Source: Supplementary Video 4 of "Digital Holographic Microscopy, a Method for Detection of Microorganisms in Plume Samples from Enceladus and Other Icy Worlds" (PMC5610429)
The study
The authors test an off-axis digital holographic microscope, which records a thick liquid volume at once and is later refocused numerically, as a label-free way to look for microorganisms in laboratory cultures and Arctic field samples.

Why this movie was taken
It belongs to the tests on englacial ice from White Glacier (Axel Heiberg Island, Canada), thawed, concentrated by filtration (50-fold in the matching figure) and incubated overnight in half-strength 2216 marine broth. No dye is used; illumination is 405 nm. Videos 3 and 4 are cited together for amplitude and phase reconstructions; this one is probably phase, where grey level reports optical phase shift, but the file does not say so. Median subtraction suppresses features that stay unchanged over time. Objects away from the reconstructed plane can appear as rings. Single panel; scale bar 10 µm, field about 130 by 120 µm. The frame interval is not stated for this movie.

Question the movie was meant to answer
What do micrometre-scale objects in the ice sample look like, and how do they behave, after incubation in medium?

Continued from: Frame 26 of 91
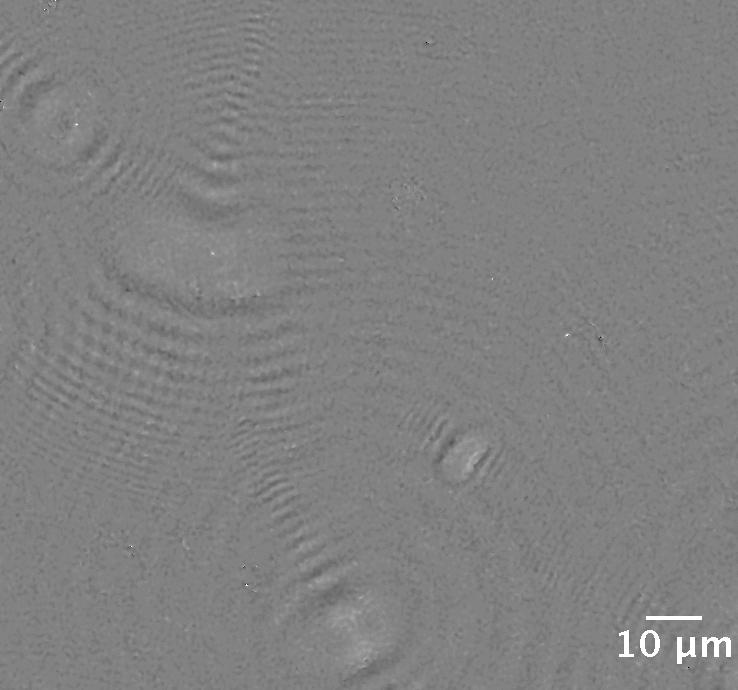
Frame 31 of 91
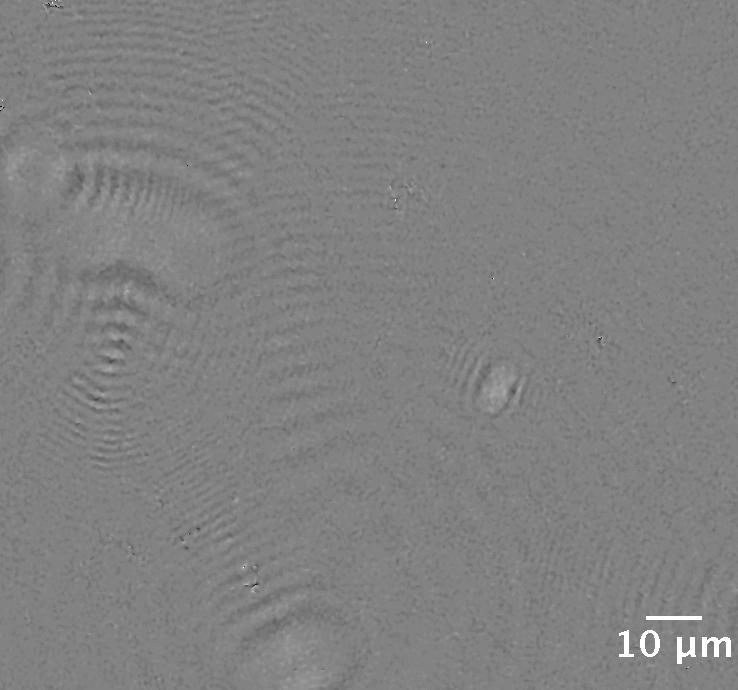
The bright-spot body has probably settled into a new swimming run, which makes its turn a true change of heading. From frame 26 to 31 it travels about 13 µm at a steady 4 µm or so per recorded step, nearly parallel to its stripes, while its bands steepen only slightly. Its path leads away from the other three bodies, so flow alone is a poor explanation; flagellar thrust fits better. A motor reversal followed by a flick remains a plausible cause of the turn, but the flagellum cannot be seen.

The corner body adds support. Its stripes turn a further 30 to 40° to nearly upright by frame 28 and stay so, and its path bends the same way over about 10 µm, so here too the change of heading lasts.

The central body keeps its course for about 10 to 12 µm and its fans flip at each new exposure, consistent with a bent cell rolling. The edge body runs a similar distance and is leaving the field, its tight stack widening again.

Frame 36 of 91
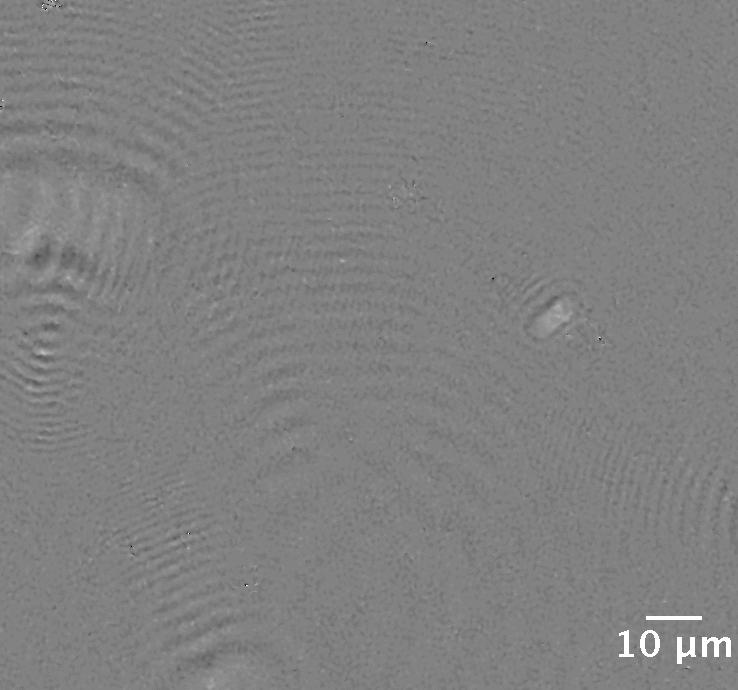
The bright-spot body is still changing heading, so the run I called settled was only a short segment. It moves about 4 µm, then its long axis and stripes swing roughly 40° within one recorded step while it covers about 3.5 µm, and it runs about 8 to 9 µm along the new axis. It therefore turns with little loss of pace; the longer interval around the turn includes a repeated frame. An abrupt turn without a clear stop fits a flick, or a swimmer steered by a brief motor change, better than flow, but no flagellum or reversal is visible.

The corner body travels about 14 µm parallel to its nearly upright stripes until its pattern overlaps the central body's. Beyond the opposite edge, another body is probably swimming the other way, because upright fringes strengthen there and shift about 16 µm. Such opposed paths argue against uniform drift, though shear between depths remains possible.

The central body slides about 11 to 13 µm on course and its fans reverse at each new exposure, so rolling continues, perhaps undersampled. The edge body has nearly left the field.

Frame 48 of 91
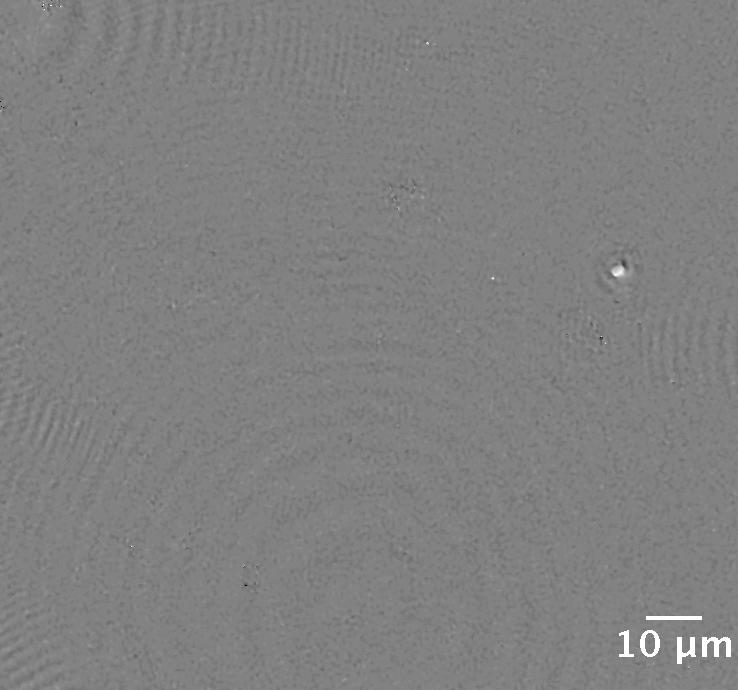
The bright-spot body has probably swum up or down into the reconstructed plane while changing course again. It advances about 12 µm as its long axis swings toward upright, then veers by roughly 80° and covers about 5 µm more. Its sideways pace falls on the way, from about 4 µm to between 1 and 2 µm per recorded step, as expected if more of its swimming is now directed along the optical axis. During the same interval its 7 µm patch contracts to a sharp core about 2 µm across. That is a plausible bacterial size, though tilting end-on would also compact it. A grain settling through focus fits the repeated course changes less well.

Flagellar swimming also remains the better account of its neighbours. The corner body emerges from the overlap and continues about 30 µm in the same direction, while the body near the opposite edge travels about 25 to 28 µm the other way. A newly distinct body near the corner body's entry point also moves opposite to it. Depth-dependent shear could still mimic this. The central body leaves on its steady course, and the edge body is almost gone, so these fading fringes reflect departures, not cells stopping. Their loss uncovers the broad rings of a deeper body whose centre stays nearly fixed.

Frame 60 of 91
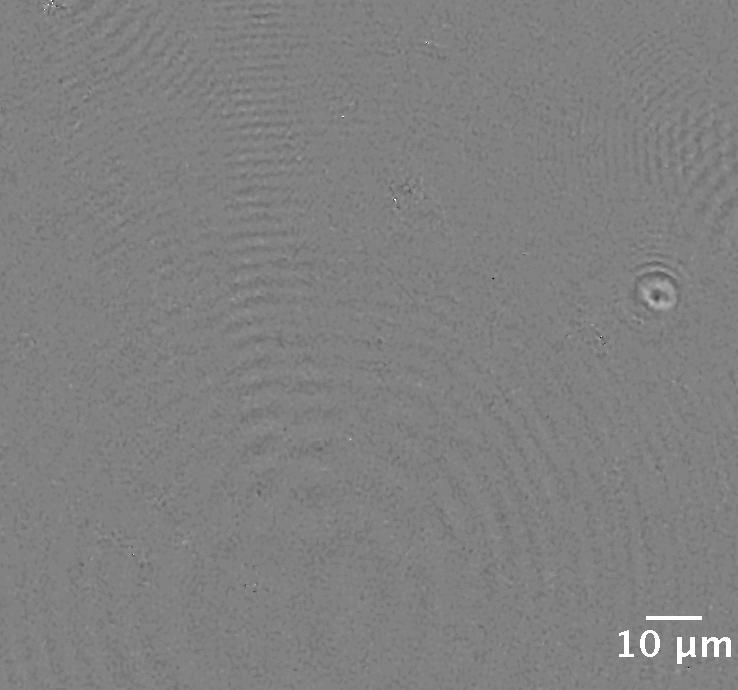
The bright-spot body has probably swum through the reconstructed plane and out the other side, with a turn in between. It lingers through frame 54, wandering within about 3 µm while its compact core changes angle. It then moves off about 9 µm in fairly even steps of 1.5 to 2.5 µm toward the nearest edge. At frame 54 the core is an elongated body nearly 3 µm long and a little over 1 µm wide, pointing roughly along that coming run, as expected of a rod pushed from one end. It then opens into a dark-centred ring about 7 µm wide, which supports a depth change more than the end-on tilt I had kept open. A motor reversal or flick could explain the slow turn, but I cannot see one.

A defocused neighbour passes it steadily, covering about 35 µm roughly opposite to that final run, while the body at the far edge travels the other way and leaves. Swimming still fits best, though shear between depths remains possible. The deeper body's broad arcs sharpen on one side into a narrow stack while its centre stays nearly in place, so it probably rolls or tilts there.

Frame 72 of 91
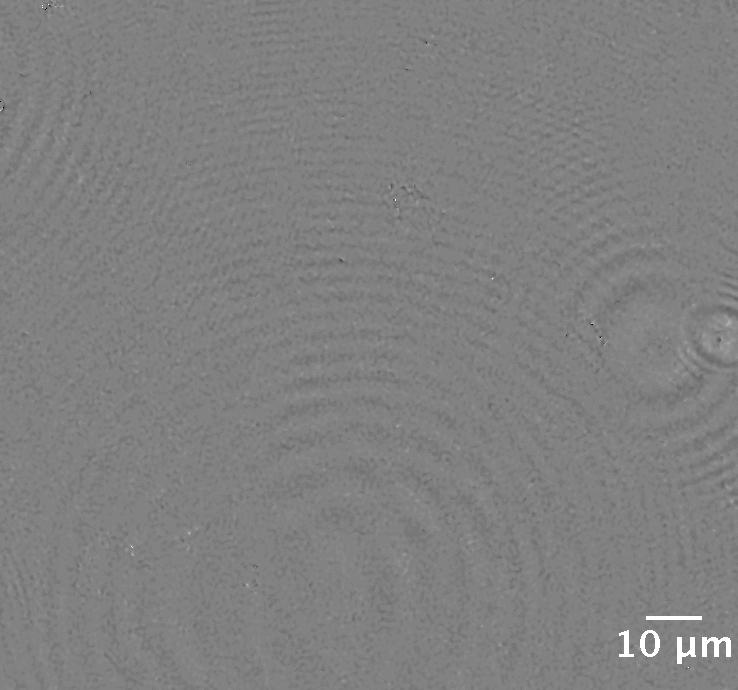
The bright-spot body is probably still swimming toward the nearest edge while moving slowly farther from focus. It covers about 14 µm on a fairly steady heading, and its rings widen from about 7 to between 9 and 10 µm. Its pace dips from about 2 µm to between 1 and 1.7 µm per recorded step around frames 64 to 69, then recovers without an obvious turn. Weaker thrust, or more travel along the optical axis, would explain the mild lull.

A second, deeper body comes in along that edge and passes it almost head-on, moving about 4 µm inward in the last recorded step as a broad disc. Opposed travel again fits independent flagellar swimming, though shear between depths remains possible.

The deep body behind the broad arcs behaves differently. Its narrow stack shifts about 17 µm by frame 64, but two stacks coexist on the way and the arcs' centre travels little. My rolling-body reading is therefore uncertain: two overlapping bodies, or a non-motile particle turning in place, also fit.

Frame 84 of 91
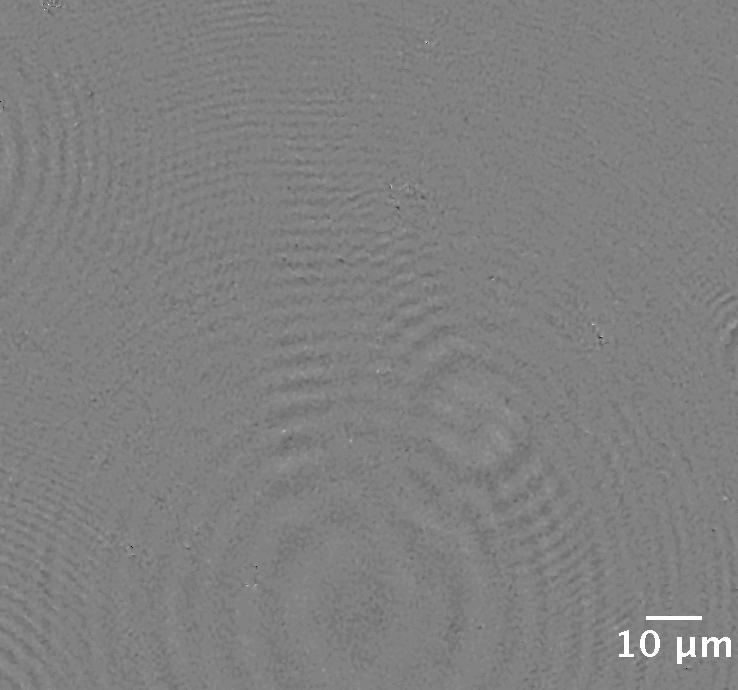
The second, deeper body is probably a cell holding a swimming run while its long axis wobbles. It covers about 35 µm inward along a nearly straight path, at an even 3 to 4.5 µm per recorded step. Its opposed fans swing between upright and slanted, yet by the end its stripes again lie close to parallel with its path, as expected of a rod pushed along its own axis. Its disc stays broad, so it has not come into focus. Such constancy fits steady thrust; depth-dependent shear remains possible.

The bright-spot body leaves the field by about frame 78, still heading outward. Tight bands appear at the same edge in the current frame, which could be its return after a reversal or another arrival.

The deep body behind the arcs barely travels, and its rings become more complete around a nearly fixed centre. This supports a turning, non-motile particle or attached cell over the rolling swimmer I first proposed, though swimming along the optical axis is not excluded.

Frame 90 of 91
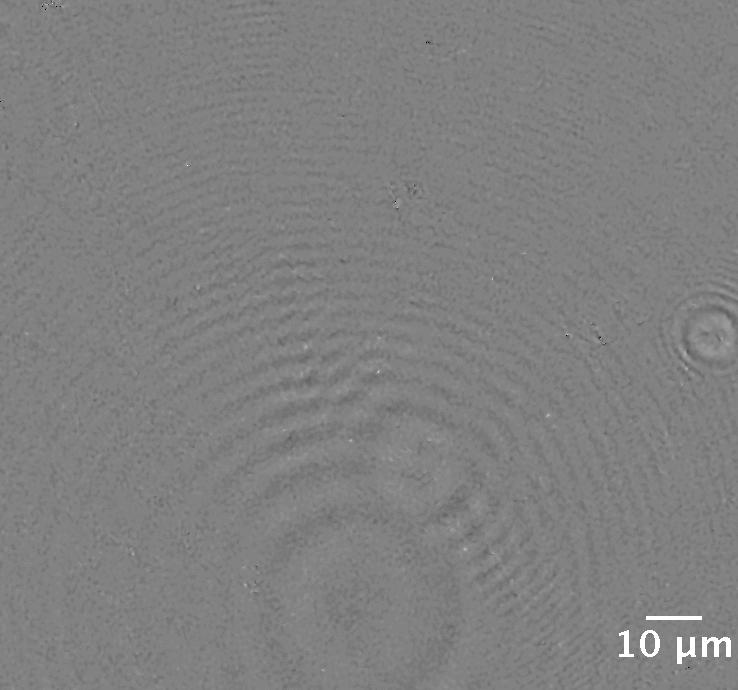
The second, deeper body has probably resumed its run after a brief lull. It shifts only about 1 to 2 µm by frame 86, then about 10 to 12 µm by frame 90. Its stripes swing toward level and back, ending nearly parallel to its path. A flagellated rod that slows, wobbles and pushes on along its axis fits, though a tilt could mimic the lull.

Another body enters where the tight bands appeared and moves inward by about 3 to 4 µm after frame 88. Its nearly circular rings, about 8 to 9 µm wide, resemble those of the bright-spot body as it left, so a return after a turn is plausible but unproven.

The deep body's centre stays put while its narrow stack broadens into arcs on one side. This corrects my trend toward complete rings and again fits turning in place, active or Brownian. Opposite, two edge fringe sets fade by frame 88, probably because their sources left or turned.

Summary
The system is a bacterial community from glacial ice, thawed and fed overnight. Broth probably let surviving cells rebuild the proton or sodium gradient that drives flagella, though metabolism and flagella are not visible here. Several bodies at different depths behave like swimming cells. The edge body runs nearly straight for about 79 µm in frames 1 to 28, at about 4 µm per recorded step, with its inferred long axis along its path. A two-lobed, deeper disc crosses it the opposite way in frames 1 to 22. A central body slides about 3 µm per step in frames 1 to 36 while its fans of scattered light flip sides, as a bent cell rolling against its flagella would show. The bright-spot body halts, backs up and turns around frames 22 to 26, turns again by frames 34 and 46, passes through focus in frames 46 to 55, then leaves by frame 78. The corner body also turns, around frames 22 to 24. A second deep body crosses inward from about frame 70 to 90 with one brief pause. Another deep body turns around a nearly fixed centre, so not everything swims.

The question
The movie answers partly. Most objects appear as discs, rings and paired fans because they lie out of focus, and these patterns overstate their size. The best view of shape is the bright-spot body, with a core about 2 µm across at frame 48 and an elongated body nearly 3 µm long and a little over 1 µm wide at frame 54. Behaviour is clearer: independent headings, repeated turns and opposed, crossing paths throughout make active swimming the likeliest explanation. The straightness of the runs excludes diffusion alone, whatever the frame interval, because distance grows in proportion to elapsed exposures. Shear between depths is harder to exclude, but would not readily turn single bodies. About two in seven frames repeat the one before, so apparent pauses must be judged on new exposures, and without their interval I cannot give speeds. In related field work, unmoving prokaryotes could not be told from debris by this method, whereas swimming was unmistakable (PMC4728210). The movie does not show growth, species or flagella, and without an unfed control it cannot show that the medium caused the motility.

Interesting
The central body's fans flip at almost every new exposure, with only occasional slips, while it keeps its course (frames 7 to 36). This could mean a curved or helical cell rolling near half the recording rate, or faster and undersampled. I am fairly confident that it rolls; a bent grain carried by flow is the main rival. Faster recording, refocusing on its own plane and comparison with killed cells would test it.

The bright-spot body turns by large angles between runs. Its first turn, a halt, a backward step and a swing of about 65° (frames 22 to 26), resembles the reversal and flick of polar-flagellated Vibrio alginolyticus (PMC4640873). I am confident of the turns but not of the mechanism. Three-dimensional tracking and flagellar staining would test it.

One deep body stays put while neighbours travel (clearest in frames 40 to 90). It could be an attached cell, a dormant cell or mineral, so the community may be mixed in activity; in White Glacier ice itself only 0.5% of cells stained as live (PMC13184969). I am unsure which. Viability and DNA stains, with sampling before and during incubation, would separate these.

